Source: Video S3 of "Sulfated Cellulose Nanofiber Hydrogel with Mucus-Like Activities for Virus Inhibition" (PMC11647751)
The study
The authors make mucus-inspired hydrogels from cellulose nanofibers gelled with calcium and test how they affect virus infection of cultured cells. The main material carries sulfate groups (SCNF); a comparison material, oxidized cellulose nanofiber (OCNF), carries carboxylic acid groups instead.

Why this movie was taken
It is one of three live-cell recordings, the others being the Ca2+-SCNF hydrogel and a control listed without hydrogel. This one is labelled Ca2+-OCNF. Vero E6 cells are exposed to HSV-1 carrying a GFP gene, in the presence of Ca2+-OCNF hydrogel. The text discusses the movies with a transwell set-up (gel and virus in an insert above the cells), but the video caption does not state the set-up. Bright green is GFP, made by infected cells; the cell layer appears in what looks like a transmitted-light image overlaid with a diffuse green tint. Single panel. The printed label reads 0 - 72 h and is not a running clock; the caption gives "72 h/15 min", probably one image every 15 min. Scale and virus dose are not given.

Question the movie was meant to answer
With the Ca2+-OCNF hydrogel present, do GFP-positive cells appear during 72 h, and if so when, where and how many, and does the cell layer change?

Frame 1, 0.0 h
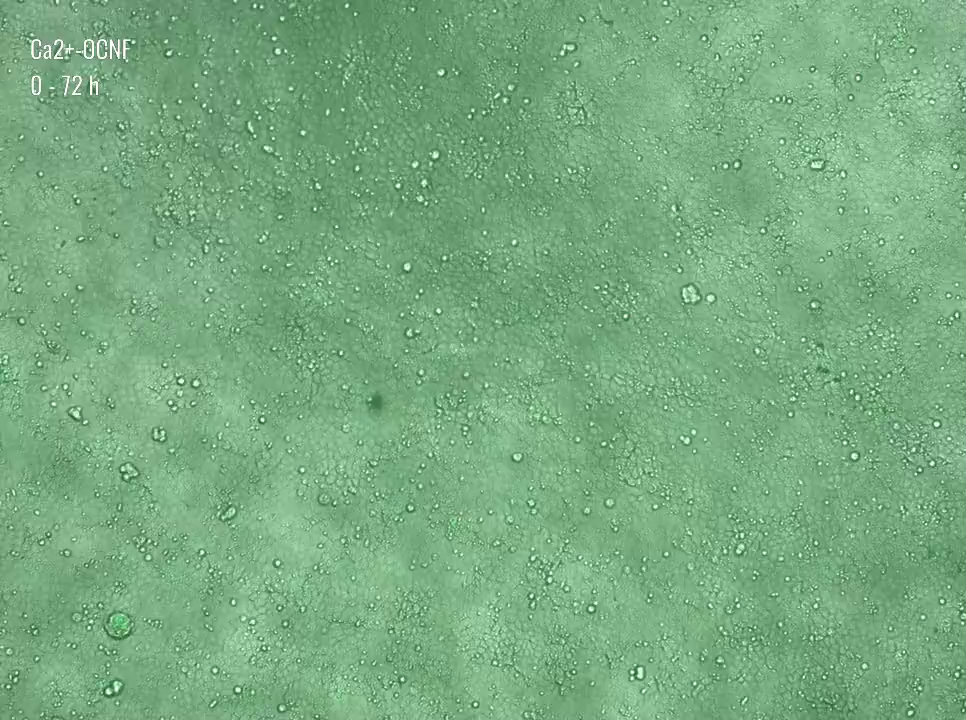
Vero E6 cells, an African green monkey kidney epithelial line, form the living sheet that HSV-1 must reach and infect. In other work, HSV-1 first attaches to negatively charged heparan sulfate through gC and gB; gD then binds a receptor such as nectin-1, and gB with gH/gL fuses the envelope with the cell membrane. Capsids deliver DNA to the nucleus, and new virus can pass to neighbours within about a day. Vero E6 cells lack the type I interferon genes, which removes a major brake on spread, although they can still secrete interferon lambda (PMC2887373). Here GFP reports viral genome delivery and expression, so it lags behind entry.

The OCNF gel tests whether a carboxylated, calcium-linked fibre network can hold virus back without the sulfate groups that resemble heparan sulfate.

At the start the monolayer is essentially confluent, with small polygonal cells meeting along fine borders and no obvious gaps. The many refractile spheres on it are probably rounded, loosely attached or dead cells, some clumped; this early they need not reflect viral damage. No cell in the sheet stands out as GFP-positive above the diffuse background. One large round body has a brighter interior, but is more likely an autofluorescent dead-cell clump than an infected cell, since GFP takes hours to accumulate.

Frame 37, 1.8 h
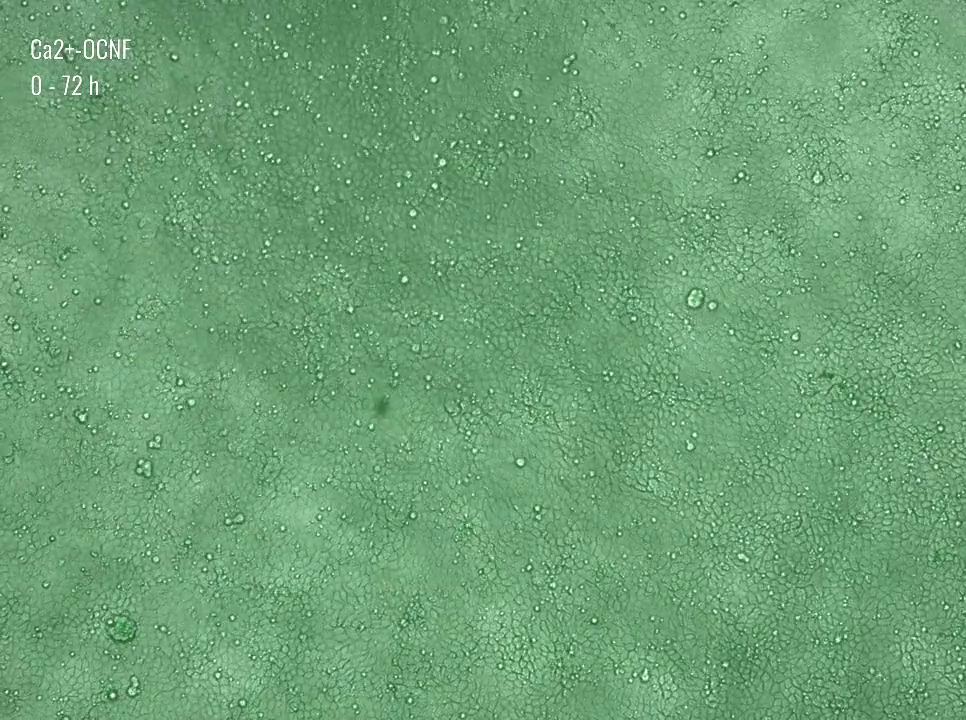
The monolayer stays intact, and no cell in it has become GFP-positive. At 1.8 h that absence says little about the gel: in other work, HSV-1 capsids can reach the nucleus within an hour or two, but a visible reporter usually needs several more hours of transcription, translation and GFP maturation. Any virus that has crossed the OCNF network could already be inside cells unseen.

The cells' polygonal outlines sharpen across most of the sheet, mainly between about 0.9 and 1.5 h, without gaps or widespread rounding. The epithelium may be settling and tightening its contacts after handling, but a slow focus shift as the plate warms would look similar, so this is not firm evidence of junction remodelling. The small refractile spheres over the cells stay about as numerous, though many change place, as loose cells or debris would.

The large bright body already loses about a third of its signal, which fits autofluorescence better than accumulating GFP.

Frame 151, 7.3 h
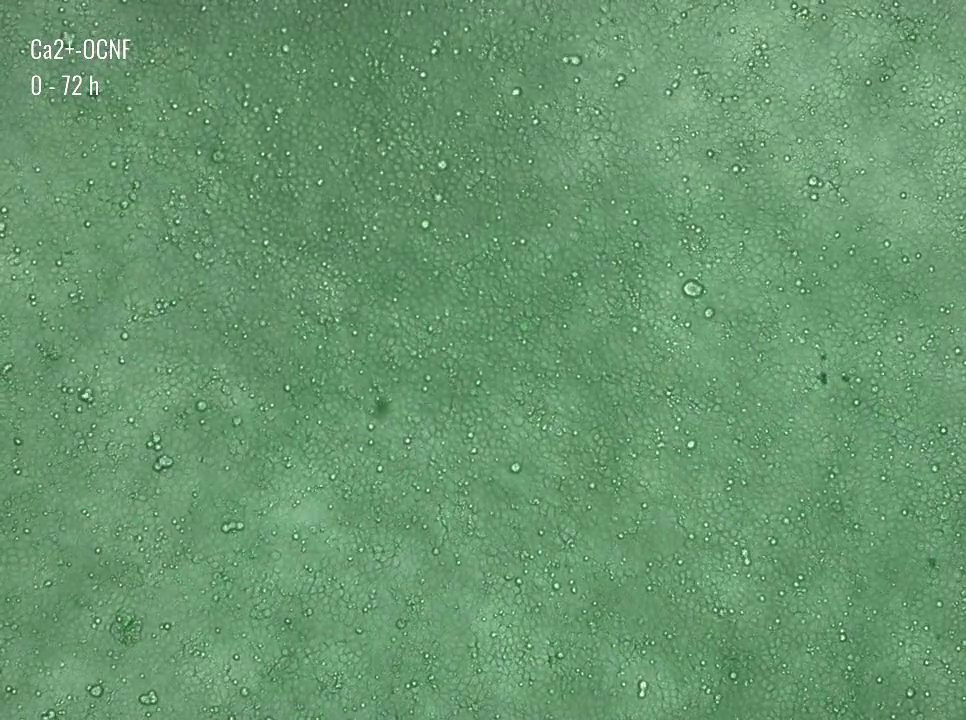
The Vero sheet is reaching the time when the first successful infections could become visible. One cell near the middle of the monolayer rises above its neighbours over the last half hour or so and is now slightly brighter than they are. This could be early GFP, because about 7 h is long enough for entry, viral gene expression and GFP maturation. The signal is barely above background and confined to a single cell, so only continued brightening in that cell would show that virus has passed the OCNF network.

The epithelium remains continuous, without gaps or spreading rounding. Its dark cell borders soften mostly by about 4.5 h, then change little. The cells may have relaxed and flattened against one another, but a focus shift remains possible; this reversal weakens the earlier idea of lasting contact tightening.

The large bright body fades and becomes more granular, supporting a decaying dead-cell clump rather than a cell building up GFP. Loose spheres persist without an obvious wave of new cell death.

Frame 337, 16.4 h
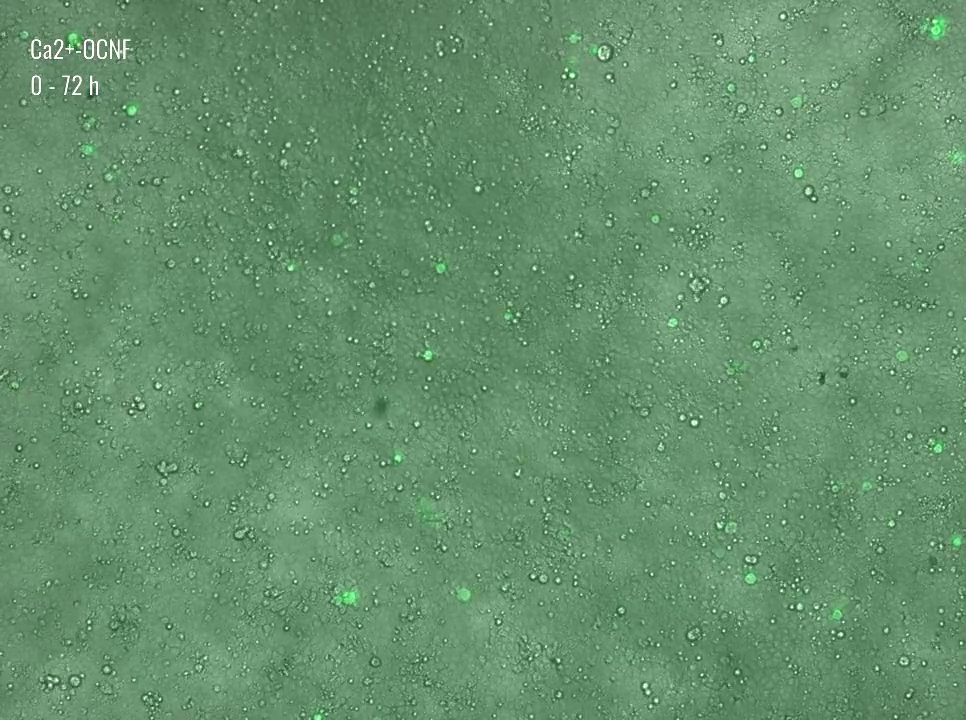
HSV-1 is now clearly expressing its genes in the Vero sheet, so infectious virus has reached cells despite the OCNF gel. The faint cell at 7.3 h keeps brightening, confirming early GFP, but its signal peaks at about 10.5 h and roughly halves by 16.4 h. More cells switch on from about 8-9 h, giving roughly thirty or more positive sites by 16.4 h. They are scattered and mostly single, as expected if separate virions started separate infections. Their staggered onset could reflect different arrival times through the gel or cell-to-cell differences in viral expression, which single-cell imaging has linked to cell-cycle stage at infection (PMC5676043).

Several positive cells shrink into compact, bright bodies, and one becomes lobed before condensing, probably as infection disrupts the cytoskeleton and adhesion. From about 15 h, a few sites, including one in the lower part of the sheet and one in a corner, widen into irregular clusters. This timing fits first spread to neighbours, although blebbing or fusion could look similar.

Most of the monolayer remains GFP-negative and continuous, but more dark-rimmed spheres lie over it; without GFP, their rounding cannot be assigned to virus.

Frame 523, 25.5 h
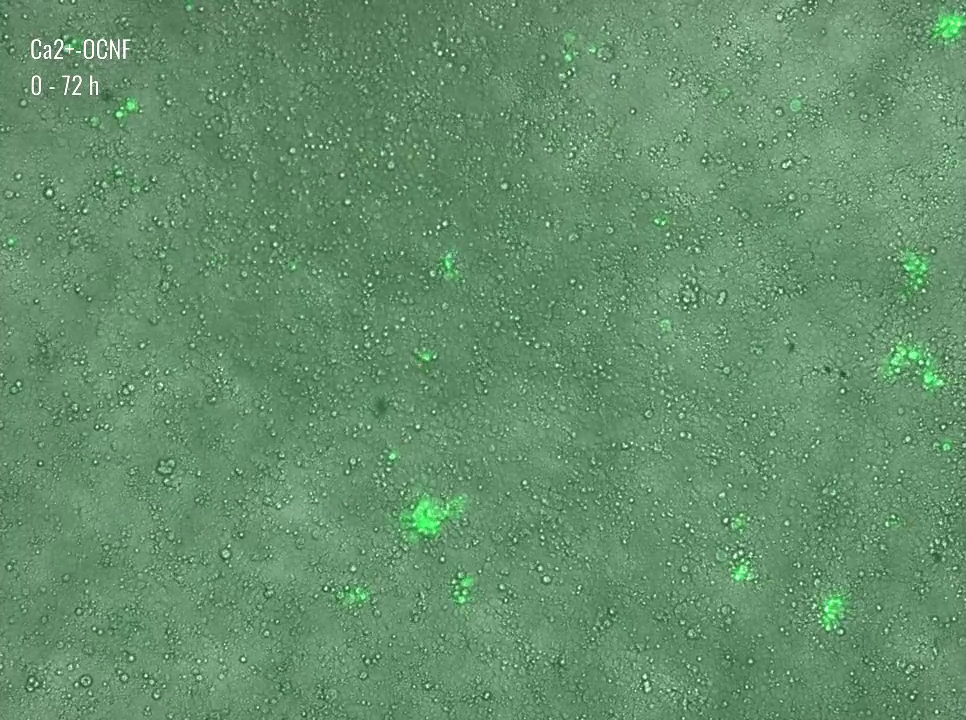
HSV-1 is now moving from scattered single-cell infections to local spread, building foci in the Vero sheet. In the lower central sheet, a faint patch brightens into a multi-lobed cluster by about 19-21 h, then draws into a denser mass with a side arm. Its cells are probably rounding and pulling together, though partial fusion is possible. New foci arise near one side of the sheet from about 19 h and keep widening, and the corner site on that side, already a small group at 16.4 h, roughly doubles its GFP-positive area.

Several early positive cells fade, and a few hours later groups of GFP-positive cells appear at or beside the same sites. This sequence supports a second round of infection in neighbours and makes blebbing alone less likely. The first cells probably lost GFP as they lysed or detached. Other isolated cells fade without leaving a focus, so there are fewer positive sites but larger ones.

Most of the monolayer stays GFP-negative and continuous. Once infection is established, the OCNF gel is not stopping local spread, which may run through cell contacts it cannot block.

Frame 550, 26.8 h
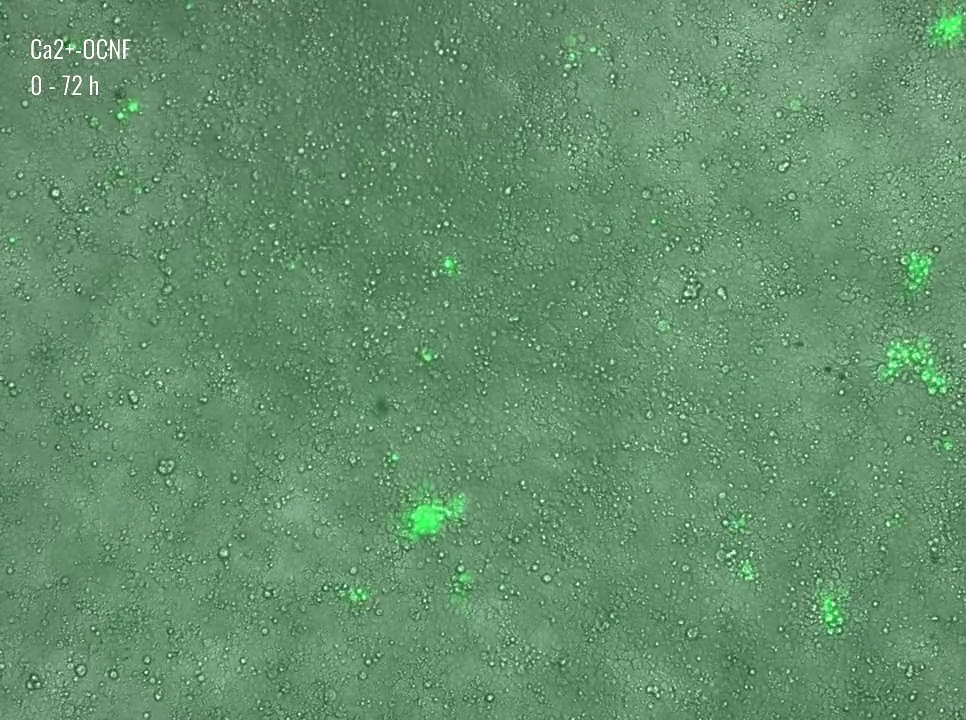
The established HSV-1 foci are maturing: infected Vero cells round up while some neighbours begin expressing GFP. In the arched focus near one side of the sheet, the cells brighten gradually and resolve into distinct GFP-positive spheres. These separate cells make extensive fusion unlikely here, although the denser lower central focus could still contain fused cells. Rounding probably reflects cytoskeletal collapse and lost adhesion late in infection.

The lower central focus stays bright in its core and gains a faint, ragged fringe, which probably marks newly expressing neighbours. The focus toward the lower corner loosens into separate round bodies, with weak signal spreading to one side.

Several smaller foci dim, including one beside a clump of refractile cells, so their cells are probably leaking GFP or detaching before spread becomes sustained. No large new focus appears and the surrounding sheet remains mostly continuous, so over this 1.3 h infection advances mainly at existing foci.

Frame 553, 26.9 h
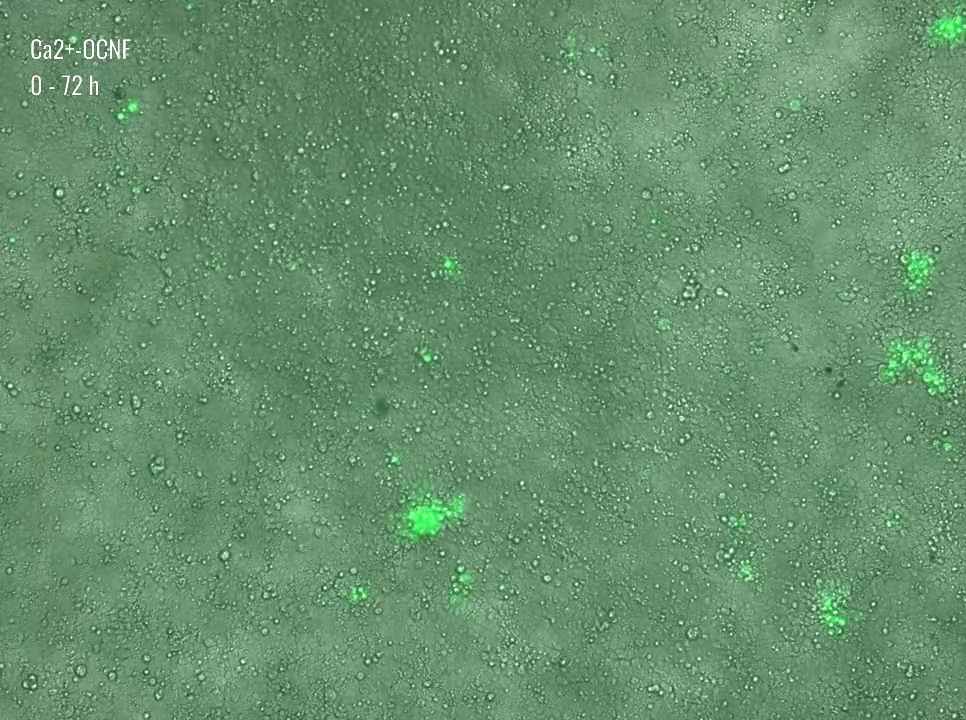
The infection does not visibly advance over these few minutes. The arched focus, its neighbour and the lower central focus keep the same outlines and much the same GFP signal, and no new GFP-positive cell appears. Small brightness differences among the faint cells are too slight to read as gain or loss of GFP. This is expected: making and maturing enough GFP to reveal a newly infected cell takes hours, so a pause this short does not mean that spread has stopped or that the OCNF gel is now restraining it.

The rounded GFP-positive cells hold their places within the foci, while several GFP-negative spheres and clumps elsewhere shift slightly over the sheet. The infected cells are therefore probably still tethered to one another or to the layer beneath, whereas the shifting bodies are loosely attached or floating. The surrounding monolayer remains mostly continuous.

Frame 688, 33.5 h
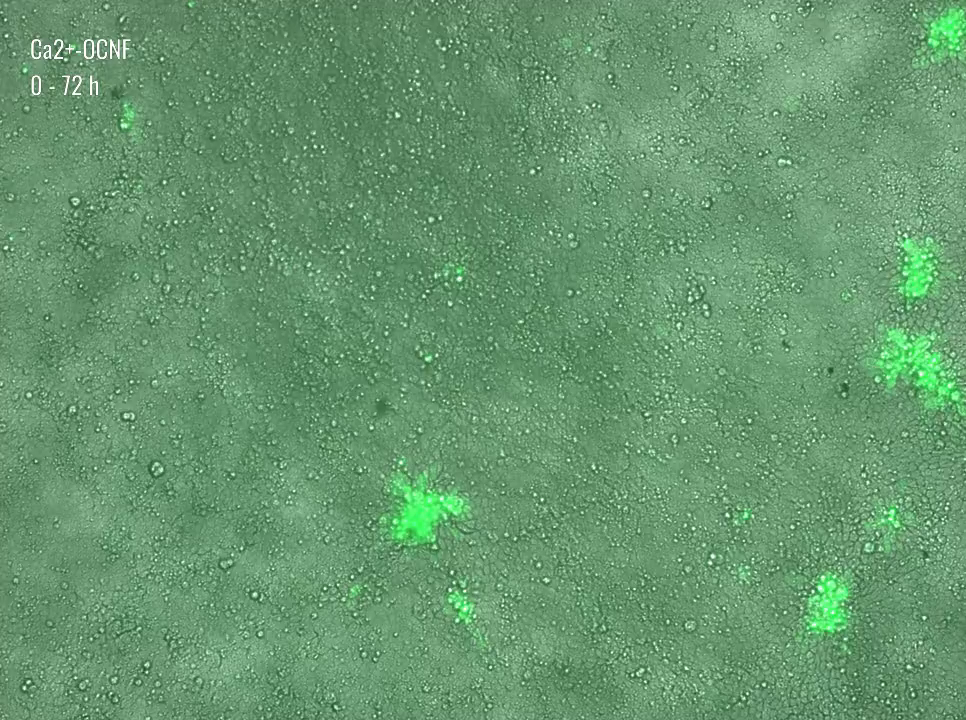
HSV-1 keeps spreading from cell to cell, and the established foci now fill in and widen. The arched focus more than doubles its GFP-positive area as cells switch on between its arms and along its outer flank, becoming a broad patch, and the corner focus beyond it also enlarges. The lower central focus grows only by about a sixth up to 29 h, mainly as a short new arm, then its faint fringe brightens into ragged arms, as expected if neighbours infected hours earlier now reach detectable expression.

The rounded cells still resolve individually in most foci, so rounding and clustering explain them better than extensive fusion. The lower-corner focus, which had loosened, becomes denser. Nearby GFP-negative cells look stretched and point toward several foci, probably because contracting infected cells pull on attached neighbours.

Not every site succeeds: several small ones fade, while one below the central focus dims and then brightens again, and another near the arched focus's side of the sheet grows from a few cells. Growth remains local, leaving most of the sheet continuous and GFP-negative. That favours contact spread, though a local release of virus could look similar.

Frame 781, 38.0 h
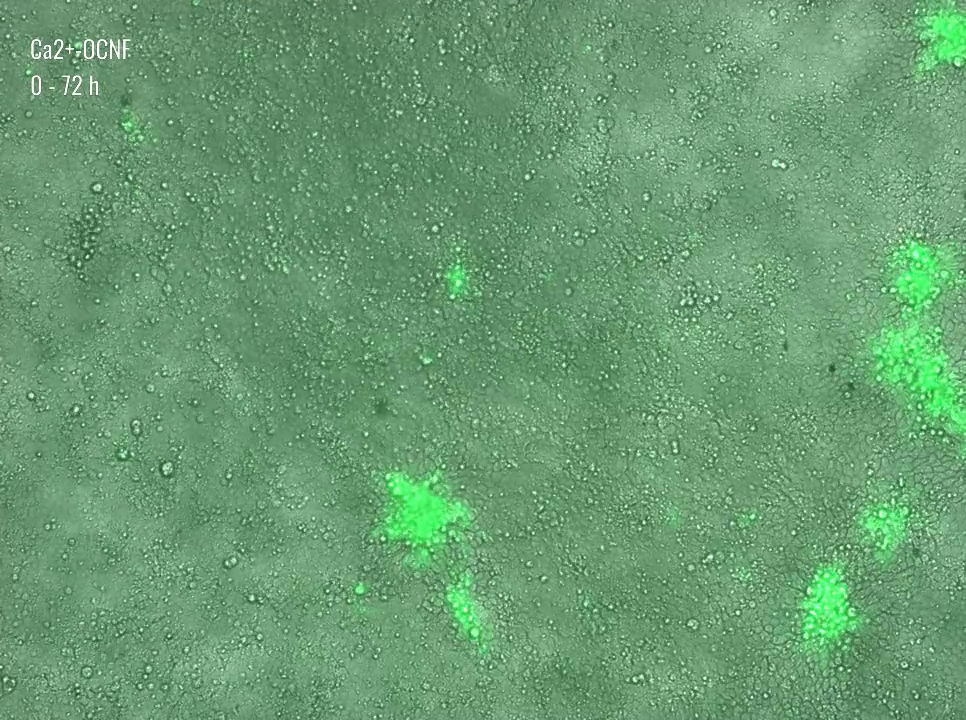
HSV-1 foci in the Vero sheet are now large enough to run into one another. The arched focus and its neighbour widen until their GFP-positive edges nearly meet by 38 h. Individual round cells still show in both, so these are plaques converging rather than cells fusing. The lower central focus fills the gaps between its arms, and the smaller focus below it lengthens.

A sparse site between the arched and lower-corner foci thickens into a patch, mostly after about 35 h, and a few weak cells near the middle of the sheet brighten. These delayed gains suggest that some small sites were slow rather than failed, probably awaiting GFP expression in neighbours infected hours earlier. The upper-corner site opposite the arched focus stays weak and dims.

Cells between the large foci remain stretched but attached. On the opposite side, GFP-negative spheres gather into a clump, which cannot be assigned to infection. Most of the sheet is still GFP-negative, so local spread dominates despite the OCNF gel.

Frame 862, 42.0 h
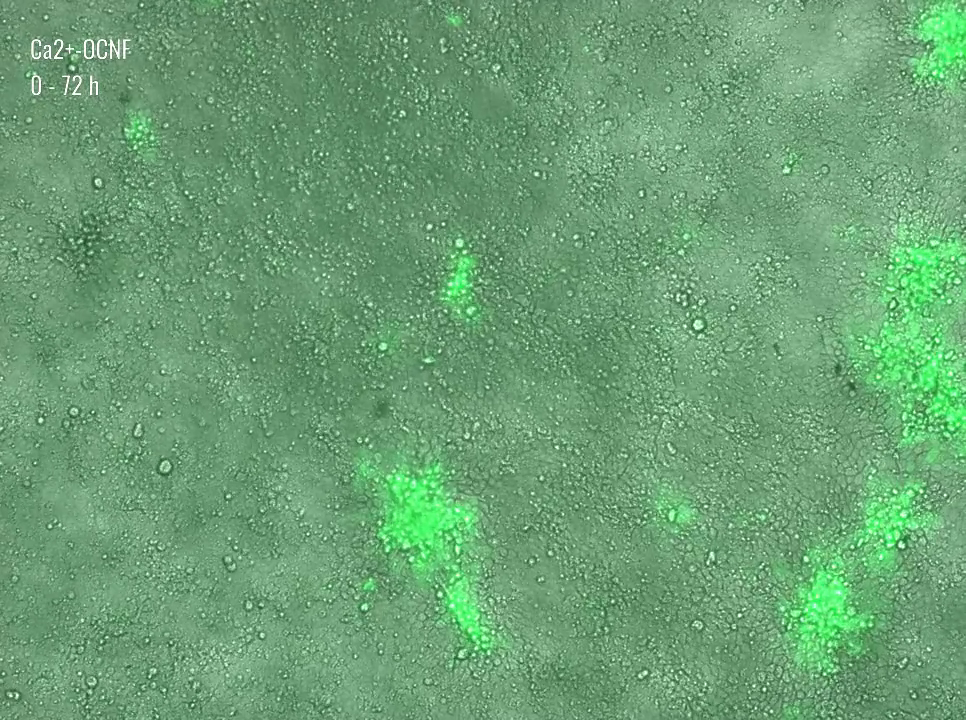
HSV-1 is entering another round of local spread, and neighbouring plaques are joining. The arched focus and its neighbour become continuous by about 41-42 h, and GFP-positive cells link the lower central focus to the elongated one below. A weak bridge also forms between the lower-corner focus and the patch above it.

Much of the gain comes after about 40 h, when faint, diffuse GFP appears in still-flat cells around several foci. Inside, the cells are round, so viral expression probably precedes rounding. The plaque cores become more granular, likely as packed cells loosen or begin losing GFP, and separate spheres still argue against extensive fusion.

Small sites recover too: the mid-sheet cluster lengthens, and a faint patch between the central and corner foci brightens. The upper-corner site also regains GFP and widens, so its earlier dimming was not failure. A few weak new spots appear away from the plaques, possibly seeded by released virus or late arrivals through the OCNF gel. Most of the sheet remains attached and GFP-negative.

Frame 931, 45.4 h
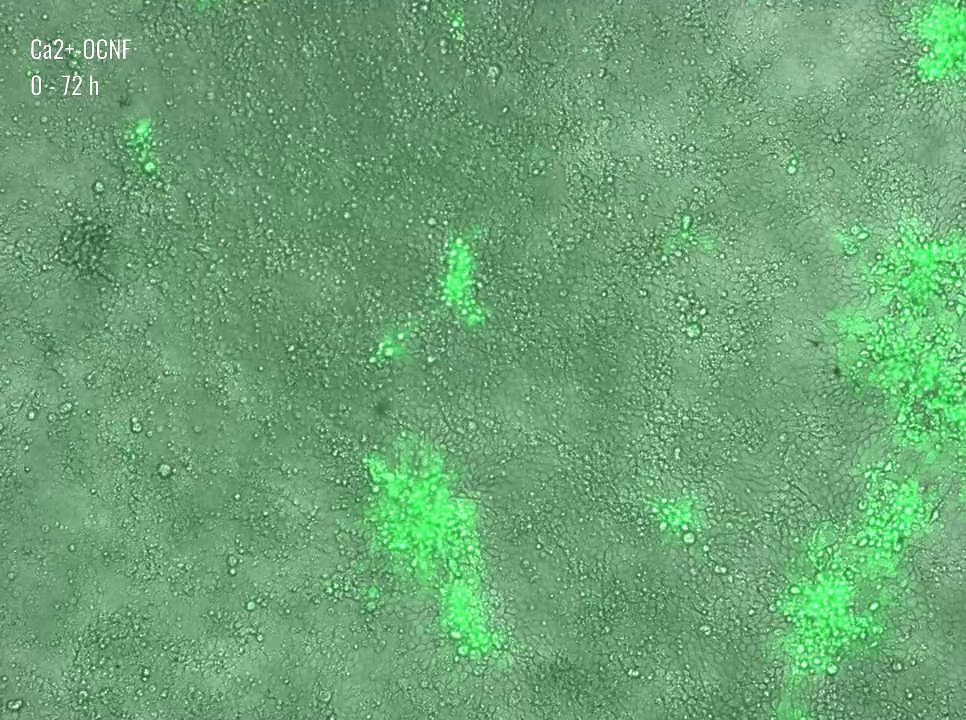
HSV-1-infected cells that had switched on GFP while flat are beginning to round up, as the next ring of neighbours begins to express it. The patch between the central and lower-corner foci shows the order: its diffuse GFP at 42 h brightens and breaks up into several compact bright bodies by about 44 h, although a soft glow of flatter cells remains around them. This supports expression before rounding. The upper-corner site opposite the arched focus also changes from a soft patch to a few compact cells.

The front keeps moving. From about 43-44 h, flat, weakly GFP-positive cells extend the arched plaque inward, while the lower-corner focus and the patch above it join through a broad band. The central focus thickens its link to the elongated one and gains ragged arms. Darker gaps open in the arched plaque, probably as late-stage cells contract, leak GFP or detach.

A small site beside the mid-sheet cluster strengthens, but at least one weak spot near the corner foci fades, so not every new signal establishes a focus. Most of the sheet remains attached and GFP-negative.

